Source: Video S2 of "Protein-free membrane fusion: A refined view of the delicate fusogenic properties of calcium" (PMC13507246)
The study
The authors hold clusters of giant unilamellar vesicles (GUVs; cell-sized artificial lipid vesicles, no cells or proteins) in microfluidic traps, exchange the outside solution for one containing calcium, and test how calcium concentration, lipid composition and membrane tension affect membrane fusion.

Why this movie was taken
It tests a negatively charged composition rich in the negative-curvature lipid DOPE (20:20:60 DOPS:DOPC:DOPE) with 5 mM CaCl2. Two separately labelled populations of the same composition are mixed: green, membrane dye Atto488-DOPE; magenta, membrane dye Atto633-DOPE. Both are overlaid on bright-field; the FRET channel is not shown. The square outlines along the top, left and bottom are PDMS posts forming the trap; gaps between them are about 6.5 µm. Solution flows slowly through the chip; the exact time calcium reaches this cluster is not given. Confocal, 10x objective, one panel. The printed clock (hh:mm:ss) runs from 0 to about 39 min 53 s over 108 frames, on average about 22 s apart. Scale bar 100 µm.

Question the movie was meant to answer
How do trapped GUVs of this composition behave over time when exposed to calcium?

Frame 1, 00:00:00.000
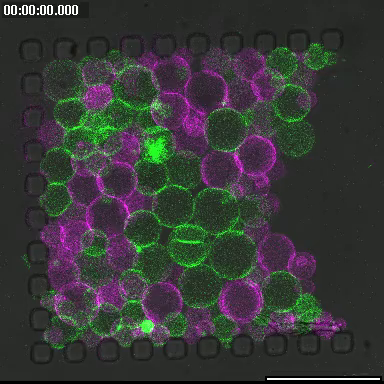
These are giant unilamellar vesicles, closed lipid bilayers around water with no proteins, so whatever they do must come from lipids, ions and membrane tension. In calcium-free solution, charged DOPS makes neighbouring membranes repel, and tightly bound water adds a further barrier at close range. Calcium should bind the PS headgroups, screen and bridge facing bilayers and strip away that water; from other work, it also condenses PS-containing membranes, which can raise tension. DOPE's preference for negative curvature should favour the stalk that joins outer leaflets. The experiment asks whether these vesicles then merely adhere, hemifuse (sharing outer leaflets), fuse fully, or rupture.

At this point the vesicles are packed by the trap and flow but mostly remain separate, with many about 25–40 µm across. Most rims carry either Atto488-DOPE or Atto633-DOPE, so widespread lipid exchange has not occurred; rims that seem to carry both are mostly where vesicles touch or overlap in depth. Many outlines are nearly round, with only some flattened contacts, suggesting limited adhesion. Some vesicles enclose smaller ones or dense lipid, and one Atto488 structure is divided by a straight membrane, perhaps a pre-existing joined pair. Nothing here clearly shows a calcium response yet.

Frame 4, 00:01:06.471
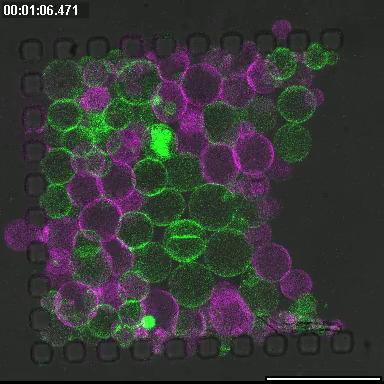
The packed vesicles are now being pushed and rearranged, mostly in the last 22 s, but the population still behaves largely as separate membranes. An Atto633 vesicle has emerged beyond the left-hand posts and remains linked to the cluster by a narrow bright region, while another lies outside the upper posts. Passing a roughly 6.5 µm gap requires a vesicle to deform strongly, so these probably had spare membrane area or lost volume while flow pushed them.

Inside the trap, several neighbours become oval or teardrop-shaped, and one Atto633 vesicle near the bottom turns taller with a less distinct rim. Merging could explain that, as could the weakened boundary beside a large central Atto488 vesicle, but compression or a shift in depth fits equally well. The straight partition in the divided Atto488 structure persists, so its compartments have not merged. Most rims still carry one dye, arguing against widespread lipid mixing; whether calcium has arrived remains uncertain.

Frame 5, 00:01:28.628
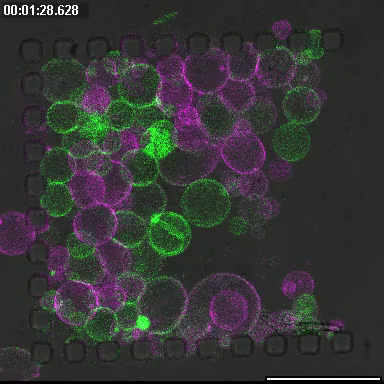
Calcium has very probably reached the cluster, because vesicles are now fusing fully rather than only sticking. Near the upper right posts, touching Atto488 and Atto633 vesicles appear to have become one with a mixed rim. Above the centre, a wide vesicle without a partition grades from Atto633-rich on one side to mixed on the other. Lipids need roughly a minute to diffuse around a membrane this size, so it probably fused only seconds ago. Calcium bridging PS, helped by DOPE's preference for stalk curvature, is the likely driver.

Near the lower posts, a mixed vesicle about 64 µm across encloses an Atto633-rich one, whose membrane may be shielded from outside calcium. Several neighbours are gone, leaving open space; fusion could account for much of their volume, but rupture or displacement between frames remains possible. The Atto488 structure rotates with its partition intact, so that barrier resists opening. Outside the left posts, the escaping Atto633 vesicle is larger as its counterpart inside disappears, suggesting it was squeezed through the gap.

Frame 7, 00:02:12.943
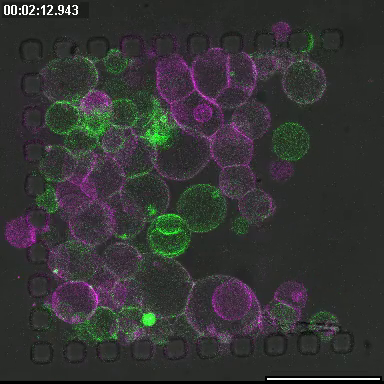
Calcium-driven fusion is now spreading through the cluster, while vesicles that have not merged are pulled into tight, foam-like contacts. The wide vesicle that was graded from Atto633-rich to mixed becomes round and evenly mixed within 22 s, as expected if lipids diffuse around one continuous membrane. Two stacked Atto633 vesicles near the top become one tall vesicle, and a new merged one beside them encloses a small Atto633 vesicle. At the upper left, a vesicle widens from about 41 to 50 µm as its neighbour disappears, roughly what combining both volumes predicts.

On the right, round vesicles turn polygonal with straight shared walls, so adhesion, probably PS–calcium bridging, can outrun pore opening. Whether those walls are two bilayers or hemifusion diaphragms is unclear. An isolated Atto488 vesicle stays unmixed, as expected if mixing needs contact. The Atto488 "partition" now looks like a closed lens, so it may be a flattened inner vesicle rather than a dividing wall.

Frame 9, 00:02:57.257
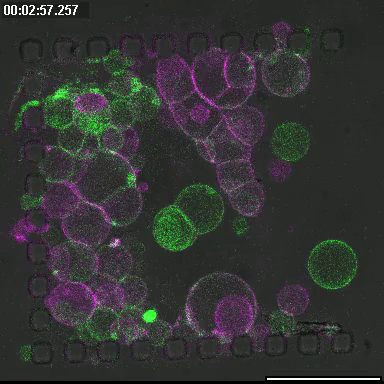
The cluster now shows the limit of calcium-driven fusion: vesicles merge, and some of the largest then appear to rupture. In the first 22 s, two neighbours in the left-hand group become one roughly 50 µm vesicle, while the central dark vesicle widens to about 65 µm as a neighbour beside it disappears. In the next 22 s that vesicle, the large upper-left one and the one by the lower posts all vanish. Vesicles this big could hardly slip intact through 6.5 µm gaps so quickly, and bright Atto488 strips at the upper-left posts and a compact mixed clump look like collapsed membrane, so lysis is likelier than displacement. Calcium condensation and adhesion probably raise tension past what the bilayer withstands.

The mixed vesicle at the bottom rounds up once its flattened partner is gone, yet it and its enclosed Atto633 vesicle survive. Shared walls on the right persist, so adhesion there still has not led to complete merging. The Atto488 "partition" now turns out to be a rounded compartment, supporting an inner vesicle. The vesicle that holds it has also pressed against the large Atto488 vesicle beside it, forming a new straight contact wall.

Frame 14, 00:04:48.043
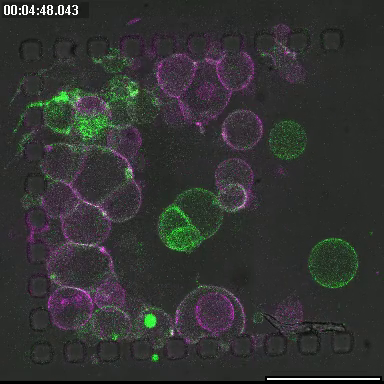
Fusion continues, but rupture now does as much to dismantle the cluster. The adhered chain on the right loses a middle vesicle between 3:42 and 4:04, and the freed neighbours round up without gaining its volume, so it probably burst. The mixed vesicle near the upper right posts collapses within the last 22 s into crumpled membrane, the clearest lysis so far. Recoil to round shapes suggests that adhesion had held those chain vesicles under tension.

Near the lower-left posts, fusion proceeds in steps: one vesicle swells as a neighbour disappears, then merges with the next into one about 57 µm wide, roughly as volume conservation predicts. The shared walls around the large central-left vesicle persist, so contact does not guarantee opening. The enclosed Atto633 vesicle in the bottom mixed one moves freely yet stays unmixed, consistent with shielding from calcium. The two adhered Atto488 vesicles keep their straight contact wall, and one still carries its rounded inner compartment, so neither has opened into the other; because both carry the same dye, lipid exchange between them could not be seen.

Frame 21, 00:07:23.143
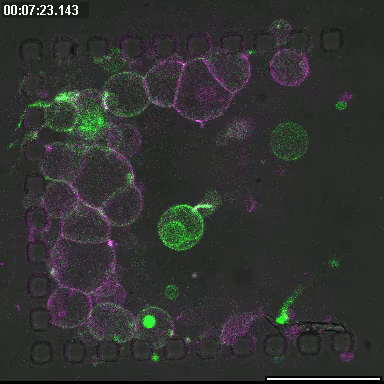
Rupture now outpaces fusion and no longer seems to need adhesion. A lone mixed-rim vesicle shrinks, then collapses to crumpled membrane by 5:32; the large isolated Atto488 vesicle turns oval, then collapses by 5:54, though it may have touched the fibre there. Calcium condensing PS membranes is probably enough to cause lysis, weakening my emphasis on adhesion tension. Another lone Atto488 vesicle survives, so timing varies.

The bottom vesicle loses its mixed outer membrane by 5:10, exposing its Atto633 inner vesicle, which stays round at about 34 µm for nearly two minutes before collapsing by 7:23; this fits earlier shielding from calcium. The larger vesicle of the adhered Atto488 pair and the mixed neighbour on its other side also disappear together, leaving a bright two-dye strip, while the partner with the inner compartment rounds up. Their contact wall therefore did not pass the rupture on.

At the upper left, two vesicles appear to fuse into one about 40 µm wide, which then adheres to the upper Atto633 group. Shared walls there and down the left side persist.

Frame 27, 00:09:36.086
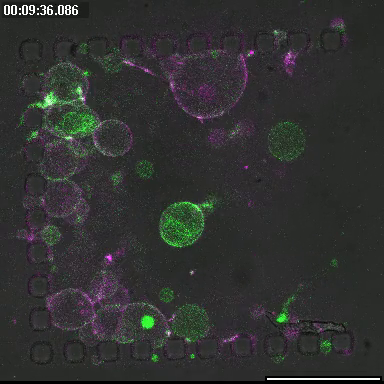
The remaining cluster now loses vesicles mainly in bursts of lysis, yet some adhered pairs still fuse late. By 7:45 the end vesicle of the upper Atto633 group collapses to a taut strand, and the lone Atto633-rich vesicle nearby crumples. By 8:07 the big central-left vesicle and two adhered neighbours are gone, and the survivors round up. Near-simultaneous loss suggests that one rupture overloads adjoining membranes, though a shared calcium threshold is possible. The large lower-left vesicle also vanishes by 9:36, leaving a small Atto633 clump.

Between 8:51 and 9:13 the wall between the last two upper Atto633 vesicles disappears while their joint outline persists, which indicates full fusion into one about 67 µm wide. That wall had lasted about four minutes, so such contacts can be slow intermediates rather than dead ends, perhaps hemifusion diaphragms. In the same 22 s, the vesicle near the lower posts that holds a dense Atto488 body widens from about 33 to 45 µm as the wall beside it shifts, probably by taking in a neighbour. Near the upper-left posts, two vesicles probably also merge around another dense Atto488 body.

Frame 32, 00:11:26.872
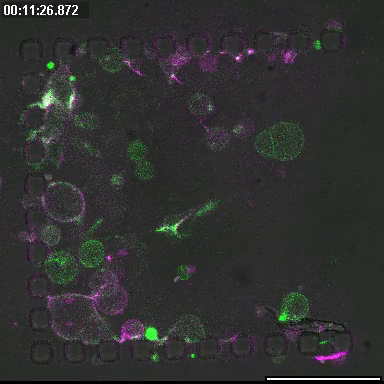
Lysis now dominates. By 9:58 the roughly 67 µm Atto633 vesicle, fully fused less than a minute earlier, collapses to strands on the upper posts, and the vesicle holding the dense Atto488 body near the lower posts leaves a two-dye strip. Full fusion therefore gives only brief stability, probably because calcium keeps condensing the merged membrane. The upper-left stack is dismantled between 10:42 and 11:26, although its pale-rimmed side vesicle, gone by 10:42, may have merged rather than burst.

The long-lived Atto488 vesicle with inner compartments bursts within the last 22 s, leaving a branched remnant. Two intact Atto488 vesicles appear toward the left posts at once; they may be its released contents, but flow is also delivering newcomers.

Fusion still occurs: at the lower left, a wall disappears by 11:26, joining two vesicles into one about 57 µm long that has not yet rounded up. On the right, an Atto488 newcomer adheres to the lone survivor, and their shared wall persists.

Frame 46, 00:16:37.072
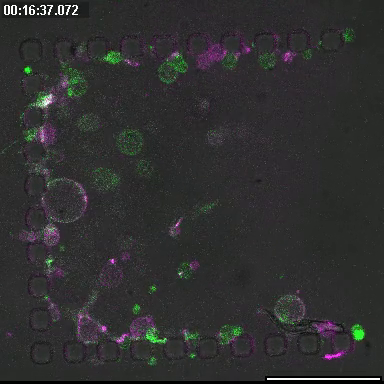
Lysis keeps thinning the cluster, but a late burst of full fusion occurs at three separate sites within the same 22 s, between 13:17 and 13:39. Beside the fibre, an Atto633 vesicle touching the Atto488 one opens into it, giving a teardrop without a partition that is Atto633-rich at its tip; the dye evens out and it rounds up by about 15:30, widening from about 22 to 25 µm. Toward the upper left, two Atto488 vesicles of about 20 µm become one of about 25 µm, as expected if volumes combine. At the lower left, the wall to an adhered Atto633 neighbour is lost, and the large vesicle becomes a teardrop, Atto633-rich on that side, then rounds up by 14:01, so these two probably fused as well. Three sites at once hint at a shared trigger such as a change in flow or calcium, though chance is possible.

The adhered Atto488 pair on the right disappears by 12:11. The large lower-left vesicle is still round at 15:08 but angular with straight to concave walls by 15:30, and by 16:37 only a small compartment remains. It probably ruptured partly and lost much of its volume within 22 s, while posts and strands held its membrane.

Resistance varies: the roughly 39 µm mixed vesicle at the left posts survives, and a small Atto488–Atto633 pair stays in contact without evident mixing for five minutes. Newly arrived Atto488 vesicles collect along the upper posts, so later events need not reflect equally long calcium exposure.

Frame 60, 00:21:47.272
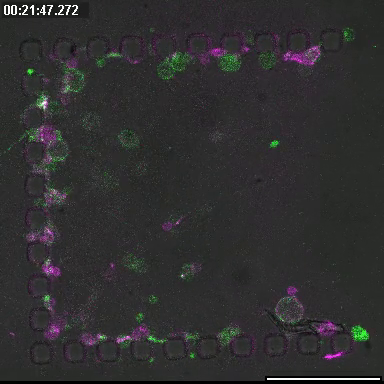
Lysis now leaves partly collapsed membrane that takes minutes to crumple. The roughly 39 µm mixed vesicle at the left posts, which had looked resistant, is still round at 18:05, but 22 s later it is an angular sac well under its former size; it is concave by 19:12 and a clump by 21:02. Most of its volume therefore escaped in one step, probably through a rupture, while calcium-bridged contacts with posts or debris pinned the membrane and prevented it from rounding up. The small compartment at the lower left likewise dwindles to debris by 18:27, so its earlier survival was only a delay.

No clear full fusion occurs. The fused vesicle by the fibre keeps its width of about 25 µm until 21:02; then, in the 22 s in which a small Atto633 vesicle docks on it, it narrows to about 23 µm, and to 22 µm by 21:47, while both dyes in its rim brighten slightly. Docking may have opened a leak, though a shift in depth could look similar. In the free Atto488–Atto633 pair, the Atto633 partner looks paler and more mixed while both lobes persist; slow hemifusion could explain this, but so could overlap or a shift in depth. Newcomers keep adhering to remnants along the posts, so membrane now mainly accumulates as collapsed, sticky aggregates.

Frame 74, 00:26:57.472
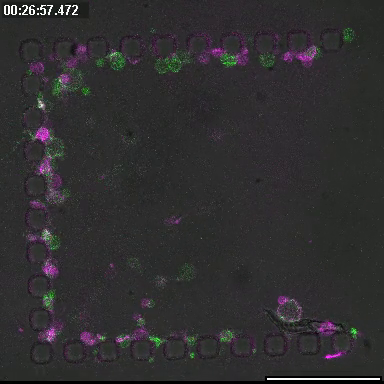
The surviving membrane is now mostly being compacted: vesicles lose volume gradually, and arrivals stick without clearly fusing. The fused vesicle by the fibre stays roughly round while narrowing from about 22 to 19.5 µm, a loss of roughly a fifth of its area and a third of its volume. Both dyes in its rim brighten by roughly 20–30%, about what that loss of area would give if no lipid left, so it is probably leaking through brief pores while its bilayer gathers into folds on the shrinking surface. A section farther from its equator could add to both changes, although the trap posts keep their focus. Several Atto488 vesicles on the posts also shrink, and one at the upper posts flattens to a strip.

The Atto633 vesicle attached to the fused one stays distinct for five minutes, as does another Atto633 body on an upper-left vesicle from 23:38. Calcium reaching newcomers before contact may favour docking over fusion.

The free pair's Atto633 lobe is still Atto633-rich at 24:00 but gone at 24:22, and in the same 22 s a similar-sized body carrying both dyes appears nearby. If that is the detached partner, it left with Atto488 lipid, which would fit some mixing before separation; it may instead be a newcomer.

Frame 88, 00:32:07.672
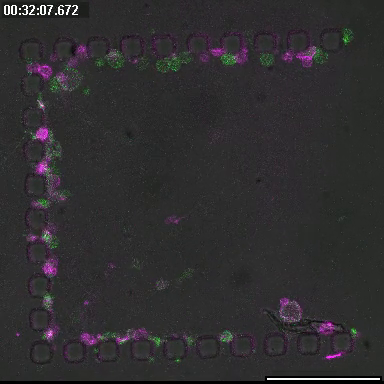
The docked membranes stay separate, and the remaining vesicles keep deflating. On the upper-left Atto488 vesicle, the docked Atto633 body pales and the vesicle's rim looks more mixed by 32:07, yet both lobes persist. That rim gains little or no Atto633; it mainly loses Atto488, as do Atto488 vesicles with no Atto633 partner, so bleaching explains most of the change and lipid exchange is not needed. The fused vesicle by the fibre also looks more Atto633-rich, but its Atto488 holds nearly steady while Atto488 elsewhere fades, so its membrane is probably concentrating as it shrinks. Some lipid from its attached partner cannot be excluded.

The fused vesicle keeps narrowing, from about 19.5 to 17 µm, so its slow leakage probably continues. An Atto488 vesicle in the open lower part of the trap flattens into a strip by 28:48, and the one at the upper right end crumples.

An Atto633 vesicle joins the upper-left corner by 27:41 and stays there for over four minutes beside a smaller body. Near the bottom posts, two small bodies disappear after 31:23, probably swept away or onto the aggregates. No clear full fusion occurs.

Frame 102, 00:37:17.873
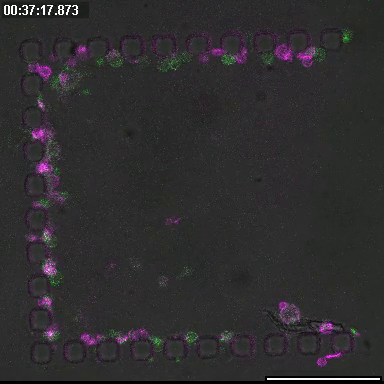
Docking now dominates, with little further deflation and no clear full fusion. An Atto633 vesicle about 15 µm wide lodges at the upper right posts by 32:51 and stays round and Atto633-rich beside an Atto488 vesicle for over four minutes. Other arrivals also remain distinct: an Atto488 body beside an Atto633 clump on the left posts and a round Atto633 body on the strip below the lower right posts, both by 35:27. Calcium already bound to these membranes probably favours sticking; in other work, divalent cations strengthen a tightly docked state that precedes hemifusion (PMC8203622). Some contacts may be held by flow alone.

The fused vesicle by the fibre narrows only from about 17 to 16 µm, in one step near 32:29 as it also shifts against the fibre, then holds that size with its Atto633 partner distinct. Its leakage has therefore slowed or paused, perhaps because its pores have resealed or little tension remains. The upper-left Atto488 vesicle fades like other Atto488 membranes but keeps a roughly round, slightly smaller outline, so it has not collapsed. Its docked Atto633 body is again a well-defined, Atto633-rich body, which suggests that its earlier paling was partly a focus effect.

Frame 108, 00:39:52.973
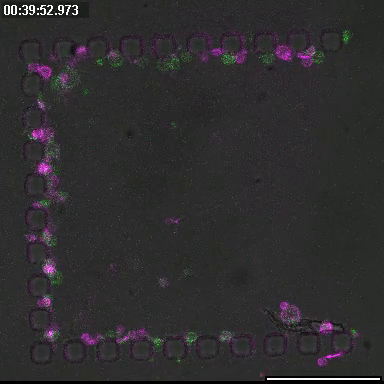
The system has nearly reached an end state: surviving vesicles remain docked, and no clear full fusion or new lysis occurs over these two and a half minutes. An Atto633 body joins the aggregate at the lower-left posts by about 38:24 and stays distinct, so calcium-treated membranes still stick on arrival. The fused vesicle by the fibre holds at about 15–16 µm beside its Atto633 partner, so its pause in leakage continues. The upper-left Atto488 vesicle keeps its faint, roughly round outline around its docked Atto633 body.

Across the movie, calcium drove protein-free membranes through adhesion and some complete fusion, but many merged vesicles then ruptured. DOPE probably eased stalk formation, while PS–calcium condensation probably raised tension. In other work, tension raises the barrier to the first stalk but favours the later expansion of the hemifusion diaphragm and pore (PMC7615193), so here it may have helped contacts that had already formed to open, and promoted lysis. The late switch to docking may reflect calcium binding before contact, lower tension or smaller vesicles; this movie cannot separate these.

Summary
These vesicles contain no proteins, so lipids, calcium and membrane tension must drive their behaviour. At 0:00 they are packed but mostly unmixed. Calcium probably arrives by about 1:28, when mixed-dye vesicles without partitions show full fusion; one mixes evenly within 22 s. Calcium presumably bridges PS headgroups and removes bound water, while DOPE eases stalk formation. By 2:57 unfused neighbours form foam-like contacts and several large vesicles have vanished, probably by lysis. Rupture increasingly dominates from about 5 to 12 min and also takes lone vesicles, suggesting that calcium condensation itself raises tension. Some fusion continues: two Atto633 vesicles whose shared wall had lasted about four minutes become one about 67 µm wide by 9:13, which collapses by 9:58. The last clear fusions come together by 13:39: the Atto488–Atto633 pair beside the fibre, two Atto488 vesicles, and probably a lower-left pair. Large vesicles that remain then lose much of their volume abruptly (15:30 and 18:27) and crumple over minutes, small ones shrink slowly, and newcomers dock without clearly fusing. By 39:52 small vesicles and collapsed membrane line the posts.

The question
After calcium exposure, trapped vesicles adhere, some fuse fully, and most of the original cluster is then lost, largely by rupture. The movie answers this clearly for the overall sequence: 0:00 shows separate vesicles, 1:28–2:57 fusion and adhesion, 4:48–11:26 repeated lysis, and 26:57–39:52 docked remnants. In another movie of the study, trapped vesicles persist almost unchanged for 41 min, so trapping and imaging alone need not cause such loss. The movie answers mechanism only partly. Without the FRET channel, hemifusion cannot be separated from tight docking, and fading Atto488 makes late membranes look more mixed than they are; at 22 s per frame, some disappearances could be displacement; and calcium arrival is inferred. With one composition and one concentration, the movie cannot show that DOPE, PS or 5 mM calcium is specifically responsible.

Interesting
1. The Atto633 vesicle enclosed in the bottom mixed one stayed unmixed, then collapsed about two minutes after its outer membrane burst (5:10). The outer bilayer may shield it from calcium. I am moderately confident, from one case; an encapsulated calcium indicator would test it.

2. Adhered vesicles were lost almost together: the central-left vesicle and two neighbours by 8:07. One rupture may overload adjoining membranes, although a shared calcium threshold is possible. Confidence is low to moderate. Laser-puncturing one vesicle, imaged at millisecond intervals, would test it.

3. The fused vesicle by the fibre held about 25 µm until 21:02, began to narrow in the 22 s in which an Atto633 vesicle docked on it, and reached 15–16 µm, apparently losing about 60% of its area and 75% of its volume. Its rim grew about 1.6-fold brighter in Atto633 and kept its Atto488 while Atto488 elsewhere faded, so the bilayer was probably gathered into folds rather than shed. Docking may have opened a slow leak. Confidence is moderate to low, because a changed section depth could both narrow and brighten the rim. Z-stacks with an encapsulated dye would measure area, volume and leakage.

